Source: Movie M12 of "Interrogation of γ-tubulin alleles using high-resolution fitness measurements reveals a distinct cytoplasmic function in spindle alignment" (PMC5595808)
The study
The authors compare budding yeast (Saccharomyces cerevisiae) carrying mutations that mimic phosphorylation of γ-tubulin, the protein that nucleates microtubules, using genetic interaction screens and live imaging of the mitotic spindle.

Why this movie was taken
It is one of six movies (M10–M15) of representative wild-type and γtub-Y362E cells with a metaphase (pre-anaphase) spindle. The caption does not say which genotype this one is. Microtubules carry Venus-Tub1 (α-tubulin; green) and spindle pole bodies carry Spc42-Cerulean (red); the colours are those given for the matching figure. The authors call the pole with brighter Spc42 the old one. Live spinning-disk confocal, 25 °C; microtubules were scored in maximum projections of z-stacks. Stacks every 5 s for 5 min (61 time points); the pole marker was collected only every 10 s. Single panel; no clock or scale bar visible in the frames supplied.

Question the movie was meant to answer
How many astral (cytoplasmic) microtubules extend from each spindle pole, where do they point, and how does this change over time?

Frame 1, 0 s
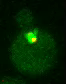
This budding yeast cell is in mitosis with a small bud, and its task is to place a short spindle so that one pole can later pass through the bud neck. In yeast the nuclear envelope stays closed. γ-tubulin complexes nucleate microtubules on both faces of each spindle pole body: those inside the nucleus build the spindle, and those on the cytoplasmic side become astral microtubules. From other work, a few dynamic astral microtubules probe the cortex, and Kar9–myosin transport and dynein pull on them to align the spindle, usually sending the old pole toward the bud. The movie tests how a cell, either wild type or carrying the phospho-mimicking Y362E γ-tubulin, sets the number and direction of these microtubules at each pole.

At the start, Venus-Tub1 is concentrated in a compact pre-anaphase spindle in the mother, just below the neck. The pole with strong Spc42, scored as old, lies on the side away from the bud, while the weaker pole is nearer the neck, so the usual polarity is not evident here. One short astral microtubule, or a bundle, runs bud-ward along the old pole's side of the spindle and probably starts at that pole. A fainter shoulder beside the new pole may be another. None visibly enters the bud, though projection of so short a spindle makes origins uncertain.

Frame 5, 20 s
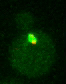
The cell loses its bud-ward astral microtubule almost at once, and for most of this interval neither pole holds a clear contact toward the neck. The process beside the old pole's side of the spindle is reduced to a faint trace by 5 s and is gone by 10 s. Catastrophe and rapid shortening probably explain this, but the microtubule could also have swung over the bright spindle, where Venus-Tub1 would hide it. The shoulder by the new pole fades too.

At 15 s a faint, short process points into the mother from the spindle's flank, and it is barely detectable at 20 s. It may be a brief new astral microtubule, but its pole of origin is unclear.

The spindle keeps its length, as expected before anaphase, and tilts slightly closer to the mother–bud axis. The old, Spc42-bright pole still faces away from the bud. With no sustained astral link visible, this small tilt cannot be assigned to cortical pulling.

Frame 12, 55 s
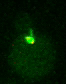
The cell regains a bud-directed astral microtubule, or a bundle, after a gap with no clear link to the neck. None is convincing from 25 to 40 s. At 45 s a slight stub of Venus-Tub1 emerges from the old pole's side of the spindle, and by 55 s it reaches one edge of the neck. It lies near where the first process did, so the old pole may have sent out a new one that crosses the spindle, though a new-pole origin isn't excluded. By 55 s it is about as long as the spindle, whereas bud-directed microtubules measured in other pre-anaphase cells grow at about 0.6 µm/min (PMC2958848), only 0.1–0.15 µm in this time. It therefore probably swung or tilted into view rather than only polymerizing.

Between 40 and 50 s, as the stub appears, the spindle swings away from the mother–bud axis and shifts about a quarter of its length toward the neck, without lengthening. A pull through this microtubule could do both, but the start of the turn may come before the visible stub, so cause and effect can't be separated.

The Spc42 difference reverses at 30 to 40 s, while both poles lie well apart and haven't exchanged places, then evens out by 50 s. Brightness here therefore varies without a change of pole, making the old-pole assignment less secure.

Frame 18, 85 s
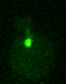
The cell keeps its bud-directed astral microtubule, or bundle, throughout this interval and extends it through the neck region to the base of the bud. The process is a shorter, brighter stub at 65 s, prominent again at 70 to 75 s with its tip just past the neck, and from 80 s a longer, dimmer strand whose tip overlaps the bud base. It is dimmer still at the neck by 85 s, but its tip stays there. Growth with loss of one microtubule from a bundle could produce this, as could tilting in depth. The process also moves steadily from one edge of the neck toward the bud's midline, perhaps swept along the cortex by Kar9–myosin transport, which in other cells makes astral microtubules pivot about the pole (PMC3983083).

The spindle becomes nearly round in projection and the two Spc42 signals close to about half their earlier separation, so it has probably turned partly end-on rather than collapsed. Measured against the mother's outline, it stays at nearly the same distance from the neck, so this contact holds the spindle's position, or at least accompanies it, without a net pull inward. With the poles overlapping and the marker sampled every second frame, neither the old pole nor the pole nucleating this microtubule can be identified.

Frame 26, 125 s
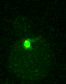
The cell trades its bud-directed astral microtubule for one aimed at the mother cortex. At 90 to 100 s the process crosses the neck region and its tip overlaps the base of the bud, reaching about a third of the bud's length; with Spc42 now at both ends of the spindle, it emerges from the bud-facing pole. Projection leaves open whether the tip lies inside the bud or along its edge in depth. At 105 s the process has swung past the bud's midline toward the other side of the neck, completing the sweep across the bud base, and a second short process leaves the same pole region on the opposite side. Two separate astral microtubules, or a splayed bundle, would fit. The first has shrunk back to the neck at 110 s and is gone by 115 s, probably by depolymerization, while the second extends sideways beneath the mother cortex.

The spindle realigns with the bud axis by 90 s, then tilts slightly without lengthening or any sustained approach to the neck. The bud-facing pole is now richer in Spc42, hinting at old-pole orientation, but the earlier near end-on turn prevents tracking identity. A faint stub by the opposite pole at 120 to 125 s may be another astral microtubule. The isolated Spc42-channel spot near the sideways tip is probably noise.

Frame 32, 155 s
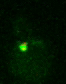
The cell goes without an astral link to the neck and keeps only its sideways microtubule. At 130 s this runs evenly from the bud-facing pole beneath the mother cortex. From 135 s its pole-proximal part dims to about a third of the brightness of the distal stretch, which stays in nearly the same place, and by 155 s the two look almost separate. Because a weak signal still bridges them in most frames, the likelier reading is a dim stretch, perhaps a single microtubule, leading to a thicker or overlapping distal bundle. Detachment from the pole or breakage isn't excluded.

The spindle steps inward by about a third of its length between 125 and 130 s, then keeps its depth and moves sideways, away from the microtubule. Pushing by the sideways microtubule against the cortex could contribute, but so could the loss of the bud-directed contact, or nuclear drift. A faint stub on the spindle's opposite flank, clearest at 135 to 140 s, may be another astral microtubule, though too weak to credit with pulling.

Spc42 is stronger at the mother-facing pole from 130 to 145 s and about equal at the two poles from 150 s, so the hint of old-pole orientation at 125 s does not hold.

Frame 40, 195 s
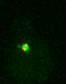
The cell loses its sideways microtubule and begins to send out new ones. The distal Venus-Tub1 stretch persists at 160 s, becomes shorter and briefly brighter at 165 s, dims at 170 s, and is nearly gone by 175 to 180 s. Its near and far ends both draw in a little, and a weak signal still joins it to the spindle at 165 to 170 s. This fits depolymerization of an attached microtubule or bundle, with some tilting in depth; a detached fragment is less likely but possible.

The spindle meanwhile shifts slightly toward this microtubule's side, mostly by 165 s, as a pull through the dim link would produce, but the shift is small. The spindle stays compact and makes no sustained gain toward the neck.

At 190 s a short, faint process points budward from the bud-facing side of the spindle and reaches one edge of the bud base, but it fades again by 195 s. A second short stub, at the limit of detection from 185 s and clear at 195 s, points toward the opposite mother cortex, its pole of origin unclear. The two are probably separate astral microtubules, though one swinging between positions isn't excluded. Spc42 is now more often stronger at the mother-facing pole, weakly favouring the starting orientation, with the old pole away from the bud.

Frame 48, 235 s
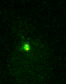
The cell re-establishes a bud-directed astral microtubule, its first sustained link toward the neck since about 105 s. At 200 s a process reaches one edge of the bud base while the weakened side-pointing stub is still present, so the two were probably separate microtubules. The stub then disappears. The bud-directed process is barely visible at 210 s, clearest at 215 to 220 s, when its bright tip appears just past the neck and overlaps the bud base, then dimmer but still present at 235 s. Its distal part is brighter than its base, possibly because two microtubules overlap there or the tip curves along the cortex.

The spindle stays compact, often partly end-on and otherwise roughly aligned with the bud axis, and gets no closer to the neck, so this contact yields no visible net pull. From 210 s Spc42 is consistently stronger at the mother-facing pole, strengthening the case that the old pole faces away from the bud. The microtubule seems to leave the bud-facing, probably new, pole, opposite to the usual pattern, though its dim base leaves the origin uncertain.

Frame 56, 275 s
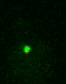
The cell loses its bud-directed astral microtubule again, and its spindle slips back into the mother. The process is reduced by 240 s to, at most, a slight shoulder at the bud-facing pole, and neither pole shows a convincing astral microtubule from 250 to 275 s. Rapid depolymerization is likely, though a short, dim or overlying microtubule could be hidden by the bright spindle.

Between 240 and 250 s the spindle moves at least half its own length away from the neck while the mother's outline barely moves, so the spindle shifts within the cell. It stays deep until 270 s, then recovers about half of the distance at 275 s. Because the slip follows the loss of contact, that microtubule may have been holding the spindle in place without drawing it closer, but nuclear drift would look the same.

The spindle looks longer at 260 s and nearly round by 275 s, which fits tilting in depth rather than anaphase elongation. Spc42 remains stronger at the mother-facing pole through 260 s, supporting an old pole facing away from the bud; its sideways position at 270 s is harder to interpret.

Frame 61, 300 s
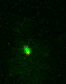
The cell ends the movie without a clear astral link to the neck, its spindle still short and in the mother, wavering around the deeper position it took after 240 s. Neither pole extends a convincing long microtubule. At 295 s Venus-Tub1 forms a narrow extension at the bud-facing pole, which could be a short astral stub or just the thinner end of the spindle seen more side-on; it is much less distinct by 300 s.

The spindle is nearly round until 285 s, then lengthens in projection, with Spc42 at both ends and an oblique tilt to the bud axis. The poles end no farther apart than at the start of the movie, so this is probably rotation back into the imaging plane; early anaphase is not demonstrated. Spc42 is clearly stronger at the mother-facing pole from 290 s, supporting an old pole facing away from the bud.

Over five minutes, the cell makes repeated but transient astral contacts, most often one visible at a time, sometimes none or two, and its spindle ends slightly farther from the neck than it began. This alone cannot identify the genotype.

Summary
Gamma-tubulin complexes on each yeast spindle pole body nucleate spindle microtubules inside the closed nucleus and astral microtubules outside it. From other work, Kar9–myosin transport and dynein use the astral microtubules to orient the spindle.

Here a short pre-anaphase spindle stays in the mother of a small-budded cell for five minutes, tilting in and out of the imaging plane without convincing elongation. Its astral microtubules come and go. A bud-ward process is present at 0 s and gone by 10 s. Another appears at 45 s, persists until about 105 s, sweeps from one side of the neck to the other, and from 70 s its tip overlaps the bud base. From 105 s a second process runs beneath the mother cortex; its base dims from 135 s, and it is nearly gone by 175 to 180 s. A last, dim bud-ward process flickers at 190 s, then lasts from 200 to 235 s.

The spindle shifts slightly toward the neck as the second contact forms (40–50 s) and slips inward after two contacts are lost (125–130 and 240–250 s). These moves are measured against the mother's outline, because the whole cell also drifts. No contact brings a net approach to the neck.

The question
The movie answers partly. The cell usually shows zero or one astral microtubule or bundle, and two at a few moments (such as 105–110 and 200 s). They point mainly toward the neck (0, 45–105 and 200–235 s), then along the mother cortex (105–175 s), with brief stubs elsewhere (15, 135–140 and 195 s). At 70–105 and 215–230 s the bud-directed tips appear to pass the neck and overlap the bud base, by up to a third of the bud's length, though projection cannot prove that they are inside it.

Counts per pole are not secure. The bud-facing pole seems to be the source at 90–130 s and perhaps at 200–235 s, while the 0 and 55 s processes seem to leave the old pole's side. Overlap with the spindle hides origins, single microtubules cannot be told from bundles, and fading Venus-Tub1 signal makes late absences weak evidence. Genotype cannot be inferred.

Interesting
The Spc42-brighter pole faces the mother at 0–25 s and usually from 160 s on, opposite to the usual yeast pattern. The old pole may be misoriented, or the spindle not yet oriented. Low to moderate confidence in pole age, because the brightness difference reverses at 30–40 s while the poles are well separated and have not exchanged places, and again at 90–120 s. A slow-maturing fluorescent Spc42 tag, followed through anaphase in many cells, would test it.

The sideways microtubule dims near its pole at 135–155 s while its distal part stays bright. A weak signal still bridges the two, so a dim single microtubule leading to a distal bundle is likelier than detachment, but weak anchorage at the pole's cytoplasmic face isn't excluded. Low confidence. Brighter three-dimensional imaging with labelled Spc72, the astral anchor, and Bik1, a plus-end marker, would help.

Contacts toward the bud last up to about a minute without net spindle approach, yet the spindle slips inward within seconds of losing two of them. They may hold position rather than pull productively. Low to moderate confidence, because the spindle also stays put at 175–185 s with no clear contact, and nuclear drift could explain the slips. Tracking spindle–neck distance with a labelled septin ring, with and without Kar9 or dynein, would test this.

